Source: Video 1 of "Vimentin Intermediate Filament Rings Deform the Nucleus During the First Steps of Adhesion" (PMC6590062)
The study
The authors let detached cultured human cells re-adhere to a surface and follow the intermediate filament protein vimentin and the nucleus during the first hours of adhesion and spreading.

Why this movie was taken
It is the control for an experiment with withaferin A, a drug that destabilizes the vimentin network; in the companion movie, cells were treated with 0.5 µM of it for 30 min before rinsing. The cells here are the untreated controls, most likely hTERT-RPE1 (human retinal pigmented epithelium) edited to express mEmerald-vimentin; the line is not stated for this movie. Epifluorescence, 20x. Two grayscale panels show the same field: left, the nucleus (stain not named); right, vimentin. The printed clock runs from 0 to 240 min over 49 frames, so about 5 min per frame; how 0 min relates to plating is not stated. Scale bar 20 µm. The match to Movie S1 rests on file order and labels.

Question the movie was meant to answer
In control cells, how do the distribution of vimentin and the shape of the nucleus behave over time during adhesion, and are they related?

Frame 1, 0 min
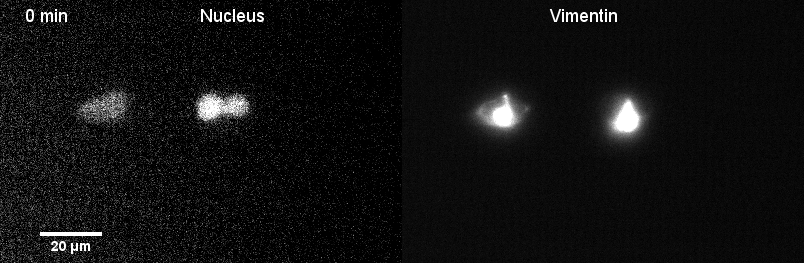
Vimentin is an intermediate filament protein. In spread cells it typically forms a cage around the nucleus that extends outward along microtubules and couples to actin and, through plectin and nesprin-3, to the nuclear envelope [PMC12989643]. Detachment rounds cells up and collapses this network toward the nucleus. During re-adhesion, integrin contacts and actin-driven spreading flatten the cell while vimentin is carried outward again. The experiment asks whether the collapsed network deforms the nucleus, and whether the nucleus regains its shape as vimentin redistributes; these untreated cells are the reference for withaferin A.

Two cells are present, both still early in this process. Each packs most of its vimentin into one dense juxtanuclear mass about 10 µm across, and from each mass a narrowing arm crosses the nucleus and ends in a bright tip near its far edge. In one cell, fainter vimentin also reaches out around an elongated, slightly irregular nucleus. In the other, the nucleus is pinched into two unequal lobes, and the arm runs exactly along the waist. An arm that spans the nucleus could be a band lying on it or a ring around it seen edge-on; the titles of this study's movies name such vimentin rings. The alignment suggests vimentin is constricting the nucleus, but one widefield frame cannot show force, depth or causation, and two closely apposed nuclei could look similar.

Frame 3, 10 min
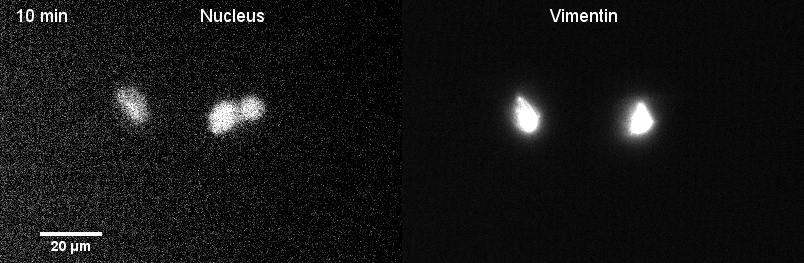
Neither cell has started to spread its vimentin outward. In the cell with the more extended network, the faint vimentin flanking the dense mass shortens by 5 min and is gone as separate arms by 10 min, leaving one tapered body along one side of the nucleus. The nucleus changes with it, from elongated to nearly round to elongated along a new axis, roughly that of the vimentin. The network may have been drawn inward, but a weakly attached cell rolling would also change both outlines in projection. Both cells shift the same way, this one by about 8 µm and its neighbour by about 4 µm, so shared drift cannot account for all the movement.

In the neighbour, the two-lobed nucleus tilts and enlarges in projection while the vimentin arm stays across its waist, ending at the far edge. That persistence suggests a stable association between arm and constriction, as a band or ring would give, though it does not show that vimentin causes the pinch.

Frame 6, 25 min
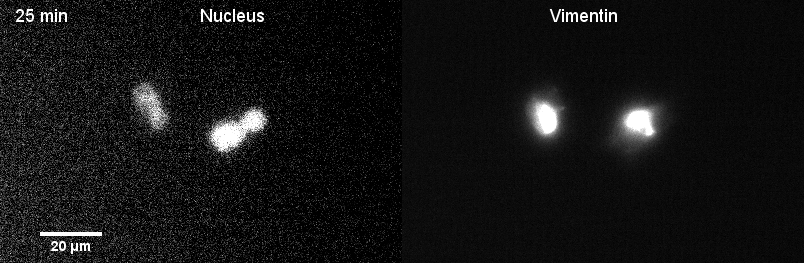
Both cells now appear to begin re-extending vimentin while most of it stays collapsed beside the nucleus. From 20 min, a short spur and faint haze emerge from one cell's mass. Its neighbour's clump turns angular, and by 25 min weak signal fans out from opposite sides. In other cells, kinesin-driven transport along microtubules and coupling to spreading actin carry vimentin outward, and probably do so here, though neither is labelled and some haze may be out-of-focus light.

The two-lobed nucleus moves independently of its clump: between 10 and 20 min it shifts about 5 µm and tilts, while the clump moves 1 µm or less and ends up on the nucleus's opposite side. The arm still crosses the waist throughout, so nucleus and vimentin turn past each other without losing that alignment, which fits a band or collar better than a lump pressing from one side. A continuous bridge between the lobes favours one constricted nucleus over two touching ones. The other nucleus lengthens from about 15 to 18 µm and may be slightly concave where vimentin abuts it. That fits local indentation, but turning or flattening could also contribute. This cell shifts about 6 µm between 10 and 25 min, a different direction from its neighbour's nucleus, so it is not stage drift.

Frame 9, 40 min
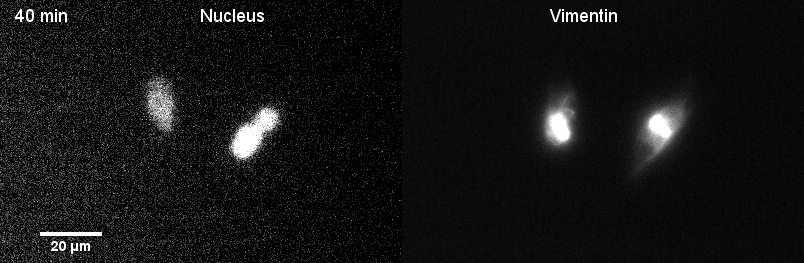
The two-lobed cell is now clearly sending vimentin outward and becoming polarized. By 30 min its haze spreads as a broad fan; by 40 min that fan has narrowed into a spindle about 35 µm long, with one edge sharpened into a straight, bundle-like band. The cell has probably anchored at two ends and pulled itself into that shape, with microtubules and actin aligning the vimentin, though none of these partners is labelled. Much vimentin still sits in a dense block spanning the nuclear waist. The block is getting smaller, which fits it feeding the periphery, but saturation hides its true content.

This nucleus swings toward the spindle axis, and between 35 and 40 min its waist changes from pinched on both sides to pinched mainly on one. This is a first sign of recovery that reorientation could mimic.

The other cell lags: its spur becomes a thin strand over the nucleus and a small loop near the nucleus's flank, close to the dense mass. That nucleus is now a smoother teardrop, narrowest beside the vimentin mass, so the possible concavity at 25 min did not last.

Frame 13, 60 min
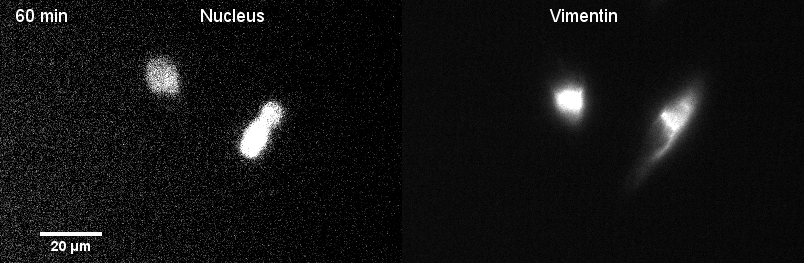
The two-lobed cell continues to unpack its collapsed vimentin as its spindle lengthens to roughly 45 µm, in line with anchorage at two ends. The juxtanuclear clump shrinks and dims while the band leaving it brightens, stronger evidence that stored vimentin is feeding the extended network, although widefield defocus could contribute. The band bows at 50 min and is straighter by 60, so it is flexible and perhaps being pulled taut, probably along microtubules and actin.

Its nucleus now lies nearly along the spindle, and the waist widens slightly by 45–50 min and then holds, so it is shallower but not gone. By 60 min the remaining dense vimentin has moved some 2 µm off the waist onto the smaller lobe, so vimentin and constriction no longer coincide exactly. Recovery accompanies vimentin dispersal, but cell elongation and turning could also reshape the outline.

The other cell fails to sustain its extension. Its strand and loop give way to short arms beside the mass, which vanish by 60 min, while its nucleus shortens from about 17 to 13 µm. Cell and nucleus shift some 8–9 µm, fastest after 50 min, while its neighbour's nucleus moves only about 2 µm; weak adhesion with rolling or retraction is likely.

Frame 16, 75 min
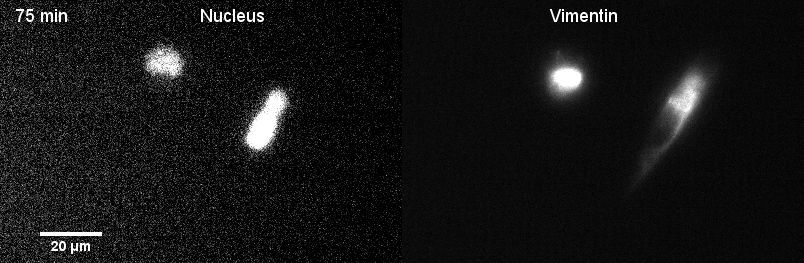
The two cells now diverge. In the poorly adherent cell, vimentin stays collapsed, becomes a smooth, bright oval and moves about 2 µm closer to the nucleus. That nucleus is nearly round at 65 min, but from 70 min it flattens beside the mass and develops a shallow notch, about 0.5 µm deep, facing it, still present at 75 min. The notch fits compact vimentin indenting the nucleus, though it is close to the resolution limit, rolling could reveal an existing bend, and force is not measured. A faint thread runs from the mass across the nucleus; it does not reach beyond it, so it is not yet outward spreading.

The spindle cell keeps dispersing vimentin: its clump dims and loosens into a meshwork filling one end, while the band persists, still flexible. The nucleus follows about 4 µm in that direction as the opposite tip stays nearly fixed, probably reflecting continued polarization on an anchored tail. Its waist shallows further, giving a club shape, so recovery again accompanies vimentin dispersal without proving that dispersal releases the nucleus.

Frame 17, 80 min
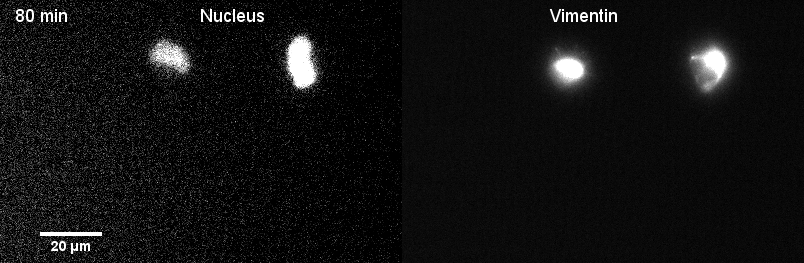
The spindle cell has lost its rear anchorage and recoiled onto its front. Within 5 min its vimentin shortens from nearly 50 µm to about 20 µm, gathering near the former leading end as the tail disappears. The nucleus is swept some 20 µm the same way. Release of the rear adhesion followed by contraction, probably actomyosin-driven, explains this better than vimentin transport, although neither is labelled. The neighbour moves only about 3 µm, excluding shared drift.

Dispersed vimentin therefore condenses again into a bright mass beside the nucleus. From it a looped remnant, perhaps the buckled band, curves round one end of the nucleus, and a strand with a bright tip crosses to the nucleus's far edge. The nucleus shortens from about 21 to 17 µm and becomes bean-shaped, its concave side under the mass. The hollow is no deeper than the residual waist at 75 min, about 1 µm, and recoil and turning also change the outline, so this is not clear evidence of renewed indentation.

In the neighbour, vimentin remains compact and its nucleus lengthens into a bean that curves slightly around it. The notch persists at about half a micrometre, consistent with local indentation without measuring force; the faint thread over the nucleus has not developed into spreading.

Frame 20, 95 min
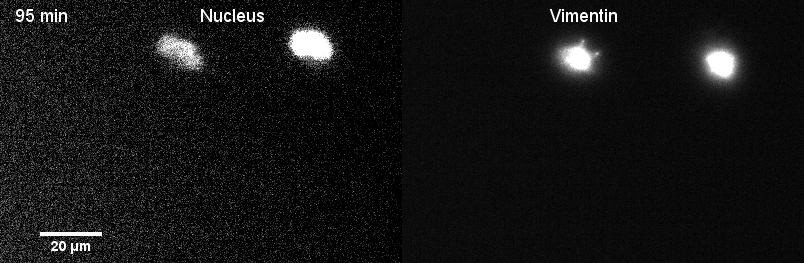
The former spindle cell has completed its collapse, and its vimentin is packed back into a detached-like state. At 85 min part of the remnant forms a closed loop about 5 µm across over one end of the nucleus, so vimentin can make ring-like structures here. The loop is drawn in, leaving a small spur at 90 min and, by 95 min, one smooth mass about 9 µm across. Its nucleus shortens from about 17 to 13–14 µm by 90 min while its long axis turns by roughly a right angle. Lost adhesion with rounding and rolling probably explains the turn. As vimentin packs down and shifts from over the nucleus to beside it, the nuclear hollow becomes shallower, from about 0.9 to 0.3–0.6 µm. Compact vimentin next to a nucleus therefore does not by itself produce a deep dent, although a dent facing along the optical axis would be missed.

The neighbour keeps most vimentin compact, yet two short threads with bright tips become clear by 90 min and persist at 95 min. Both tips lie within the nuclear outline, 1–2 µm from its far edge, so the threads are strands crossing the nucleus, not retraction fibres or protrusions of the cell border. Its nucleus elongates to about 17 µm but stays bent around the mass, with the notch deepening to nearly 1 µm.

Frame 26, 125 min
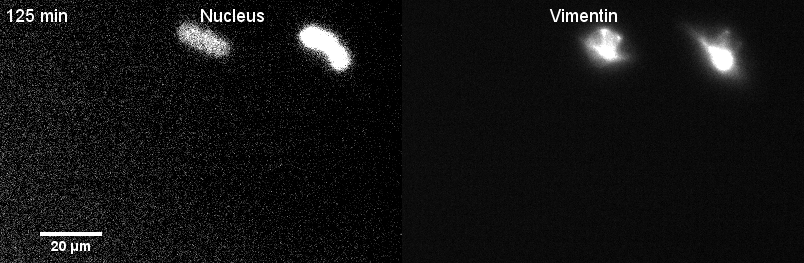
Both cells are extending vimentin again, but only one disperses its clump, and the nuclei respond differently. In the long-lagging cell, the compact mass loosens from about 100 min into a meshwork, and a broader spur appears, clearest at 120 min. The two bright-tipped strands brighten and keep ending just inside the far edge of the nucleus as the cell jumps about 4 µm after 120 min, so they travel with the nucleus and are probably perinuclear strands or parts of rings. Its nucleus loses most of its shallow notch only by about 120 min and becomes a smooth oval about 18 µm long, after the mass has begun to loosen. That order fits relief of local indentation, though the notch was under 1 µm deep and flattening could also contribute.

The former spindle cell's nucleus is a nearly smooth oval at 100–110 min, with its vimentin still densely packed beside it, so a compact clump alone does not bend it. The cell then re-anchors, pulling vimentin into a new spindle nearly 30 µm long while keeping its dense clump. As the nucleus stretches from about 14 to 20 µm and the clump moves from about 7 to 4 µm from its centre, a bend about 1.6 µm deep appears around the clump between 115 and 125 min. Stretching along a clump held close to the nucleus may be what bends it, although rolling could contribute.

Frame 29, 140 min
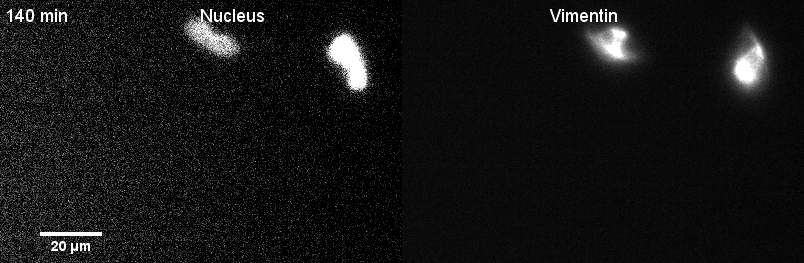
The former spindle cell has lost its anchorage again. Its vimentin process is still extended, even slightly longer, at 130 min, then disappears by 135 min as the nucleus shifts about 7 µm toward the clump end, while its neighbour moves only 1–2 µm. Such abrupt shortening fits adhesion failure and recoil, probably actomyosin-driven, as at 80 min. At 135 min bright tips line the nucleus's convex edge, and by 140 min a curved arm joins the clump to that edge across the nucleus. This arm overlies the nucleus rather than leaving it, so it could be part of a band or ring instead of renewed spreading.

This nucleus turns with the cell and keeps its bend, now separating a broad lobe from a narrower one, with the clump still lying against the concavity. The convex edge under the arm's tip is not notched, so a strand across the nucleus does not always cinch it. The bend persisted both under extension and after its loss, so stretching by the spindle alone does not maintain it; the close clump remains a candidate.

The other cell's meshwork draws modestly into points at both ends, but part of it also gathers into a broad band crossing the middle of the nucleus. Its nucleus stays an oval without a notch beside the mass, so a dense vimentin band is compatible with recovered shape.

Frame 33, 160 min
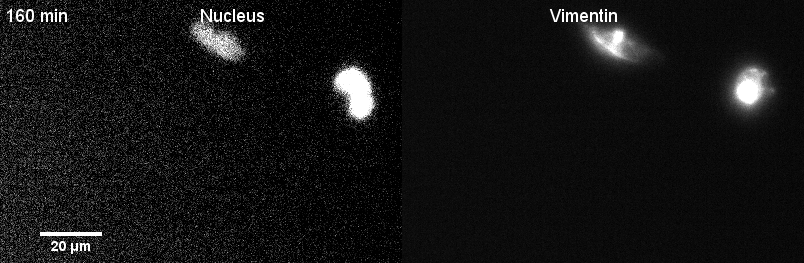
The poorly anchored cell keeps its vimentin packed against the nucleus and fails to extend it. The curved arm shortens by 145 min but still spans the nucleus with a bright tip on the convex edge at 150–155 min; by 160 min it has broken up into a low fringe, and a short spur is too new to judge. The clump stays dense and rounder. The nucleus shortens from about 19 to 17 µm and its C is deepest at about 145–150 min, with the clump in its hollow, fitting indentation, though turning and axial shortening could also deepen the curve. The nucleus shifts about 10 µm overall, mainly before 145 and after 155 min, versus 1–2 µm for its neighbour. These bursts suggest intermittent slipping or rolling on weak contacts.

The neighbour draws more of its vimentin meshwork into a tapered process, its network lengthening overall by roughly 6 µm, probably along aligned microtubules and actin. The dense band still crosses the middle of its nucleus and narrows by 160 min toward a focus at one edge, yet the nucleus stays elongated without a clear notch. Compact vimentin across a nucleus is therefore compatible with recovered shape.

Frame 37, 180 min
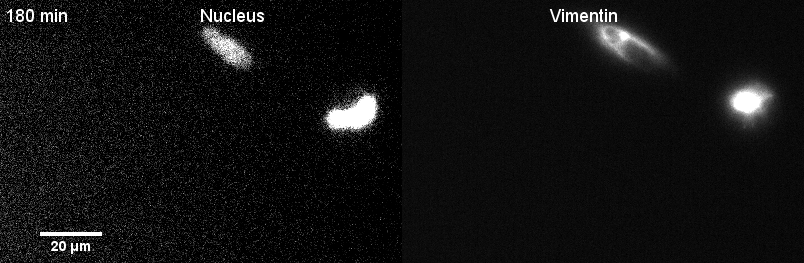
The poorly anchored cell is turning while its compact vimentin and bent nucleus stay paired. The nucleus swings about 80° around the clump, fastest after 165 min, and shifts about 7 µm while the clump moves only about 4 µm. The hollow faces the clump throughout, which fits stable nestling or physical coupling, probably with the whole cell rolling. The nucleus opens slightly at 165 min and bends again by 170 min; this could be real flexibility or out-of-plane tilt. The fringe recedes and the 160 min spur stays short, so no sustained extension has begun, and no strand clearly crosses the nucleus at 175 min although the bend remains.

The neighbour continues to unpack its vimentin into a perinuclear cage. Strands now border a darker interior overlapping the nucleus, the dense focus shrinks, and beside it a closed loop about 5 µm across lies over one end of the nucleus; the tapered network reaches about 30 µm. Its nucleus remains a nearly smooth, elongated oval, at most slightly narrowed near the loop, and shifts a few micrometres toward the process, mostly after 175 min, probably with continued polarization. Recovered nuclear shape thus still accompanies dispersed vimentin, without showing cause.

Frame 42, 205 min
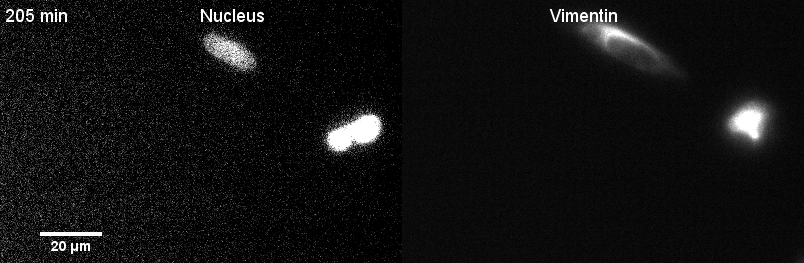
The poorly anchored cell pushes a vimentin arm across its nucleus, which changes from a C into two lobes. From 185 min a short spike leaves the dense clump toward the nucleus's far side. It lengthens and briefly forks, then thickens by 200 min, ending in a bright tip at the far edge. A slight nick where it crosses becomes a clear notch, about 2 µm deep, between 195 and 200 min, while the hollow facing the clump shallows. The deepest constriction now lies opposite the clump's bulk, at the arm's tip, so indentation by the clump alone no longer suffices. The arm follows the waist, as a band or a ring seen edge-on would. It may cinch the waist, perhaps helped by unlabelled actin or microtubules, or occupy a cleft already there. Clump and nucleus shift about 6 µm together, and rolling could also turn an existing ring into side view or expose a hidden fold.

The neighbour finishes dispersing its dense focus: the small ring disappears by about 195 min into a smooth cage with a brighter flank, and its process briefly shortens before extending further. Its nucleus stays a smooth oval, so recovery persists alongside dispersed vimentin.

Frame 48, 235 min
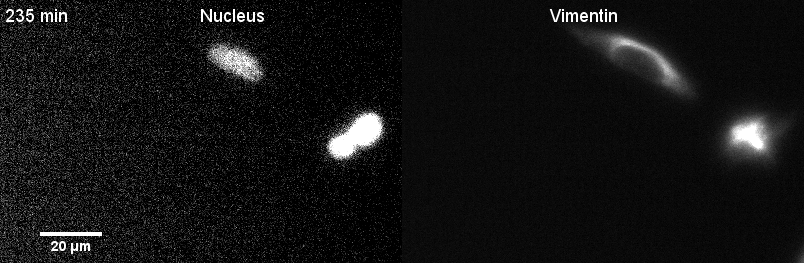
The poorly anchored cell is beginning another attempt to extend vimentin, while its dense clump moves closer to the nuclear waist. The clump moves about 4–5 µm, while the nucleus shifts only about 1 µm but turns. Clump and nucleus can therefore move separately, and whole-cell rolling alone is not a full explanation. The arm keeps crossing the waist to the far edge, where the deeper notch remains until at least 230 min; meanwhile the side facing the clump also deepens, from about 0.4 to 1 µm, so the waist becomes nearly symmetrical. The lasting match between arm and waist as the nucleus turns fits vimentin straddling or encircling the waist, or resting in an existing cleft. The mass becomes angular, its halo widens and a faint outward spike appears, but most vimentin stays compact.

The neighbour continues to polarize, its leading tip advancing about 7 µm as the flank of its cage gathers into a curved band, probably along microtubules and actin. Its nucleus advances 3–4 µm yet stays a smooth oval: vimentin lying close along a nucleus need not notch it.

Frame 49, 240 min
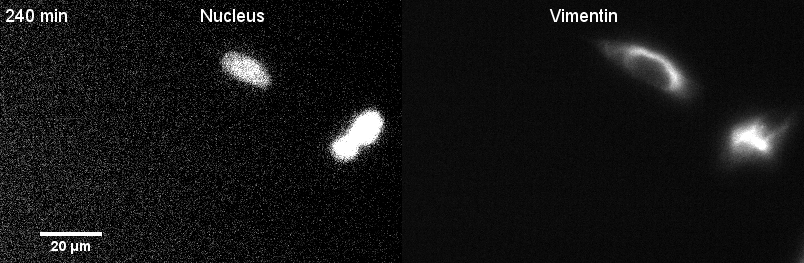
The well-spread cell is pulling in one end of its vimentin network while its nucleus shifts toward the other. The end farther from the neighbour shortens by about 8 µm as the opposite tip barely moves, reducing the network from about 45 to 37 µm. The nucleus moves about 4 µm toward the neighbour, whose own nucleus shifts about 1 µm, excluding stage drift. Rear retraction with probable actomyosin pulling fits, though one interval cannot establish sustained migration. The curved band stays pressed along one side of a smooth, slightly shorter oval nucleus, so shortening without a compact clump does not bring back a notch.

The poorly anchored cell extends vimentin further: its spike becomes a distinct arm and its fringe widens, while the dense core shrinks but still overlaps the waist. The waist has not measurably changed, so this early dispersal has not yet brought nuclear recovery. The movie ends with an oval nucleus inside dispersed vimentin in one cell and a waisted nucleus still crossed by dense vimentin in the other, an association rather than proof of cause.

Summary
In re-adhering cells, vimentin collapsed beside the nucleus is carried outward as the cell spreads. Elsewhere this depends on kinesin transport along microtubules and coupling to actin; neither is labelled here. At 0 min both cells hold most vimentin in a dense juxtanuclear mass, with an arm crossing the nucleus; one nucleus is pinched along that arm. That cell spreads first: by 60–75 min its vimentin forms a spindle nearly 50 µm long and its waist shallows. Around 80 min it recoils, probably after rear adhesion fails, and by 95 min its vimentin is repacked, while its nucleus rounds to a nearly smooth oval by 100–110 min. A second spindle fails by 135 min; its nucleus bends from 115–120 min, becomes two-lobed at 200 min, and vimentin is re-extending at 240 min. Its neighbour lags, with a shallow notch at 70–115 min. From about 100 min its vimentin loosens, by 120 min the notch has mostly gone, and by 180 min a cage and tapered process surround an oval nucleus. Dispersal is reversible and seems to depend on stable anchorage.

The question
Partly. Nuclear shape follows where vimentin lies more than how compact it is. Two-sided waists coincide with an arm across the nucleus, within about 1 µm of the waist (0–55 and 200–240 min), and one-sided bends face a close clump (120–180 min). Dispersal accompanies shallowing (40–75 min), and in the neighbour the mass loosens before a notch under 1 µm deep fades (100–120 min). But tightly repacked vimentin lay beside a nearly smooth nucleus (100–110 min), and strands or bands also crossed nuclei without notching them (95–160 min). Elsewhere vimentin accumulates at nuclear concavities in breast cancer cells, and depleting it restores shape [PMC11647624]; in fibroblasts its bundles line nuclear grooves [PMC7590159]. Two cells in widefield, with rolling and saturation, show association, not cause. The one cell followed in the withaferin A companion has a rounded nucleus beside compact vimentin until about 105 min, a crossing strand from about 125–140 min and a two-lobed nucleus by 240 min; more cells are needed.

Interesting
1. An extended vimentin network collapses within about 5 min (75–80 min) and starts re-extending about 30 min later. Its total signal changes by only some 6%, despite saturation, so the protein is moved rather than lost; it may be pulled in intact by contraction rather than disassembled. The collapse is certain, the mechanism a guess. Blebbistatin, with labelled actin and photoconverted vimentin, could separate recoil from disassembly.

2. The arms may be vimentin rings round the nucleus seen edge-on. They end in a bright tip at the far nuclear edge, closed loops about 5 µm across appear at 85 and 170–190 min, and a confocal companion movie shows rings encircling nuclei. At 10–20 min the pinched nucleus even shifts past its clump while the arm stays at the waist. Confidence is moderate for a band, low for a closed ring or for cinching, because a persistent nuclear fold could hold vimentin in the same place. Confocal stacks with labelled lamin A/C, and laser cutting of the arm, would test this.

3. Both nuclei brighten during adhesion; the unsaturated one roughly doubles in peak signal by 75 min, and the nucleus in the treated companion also brightens. Continuing dye uptake, rounding or focus could explain this. The cell that repeatedly loses its grip has much the brighter nucleus and might carry more DNA or dye, or suffer phototoxicity that weakens adhesion, but confidence is very low with one cell. Calibrated DNA content, varied light dose and adhesion scoring across many cells would test it.

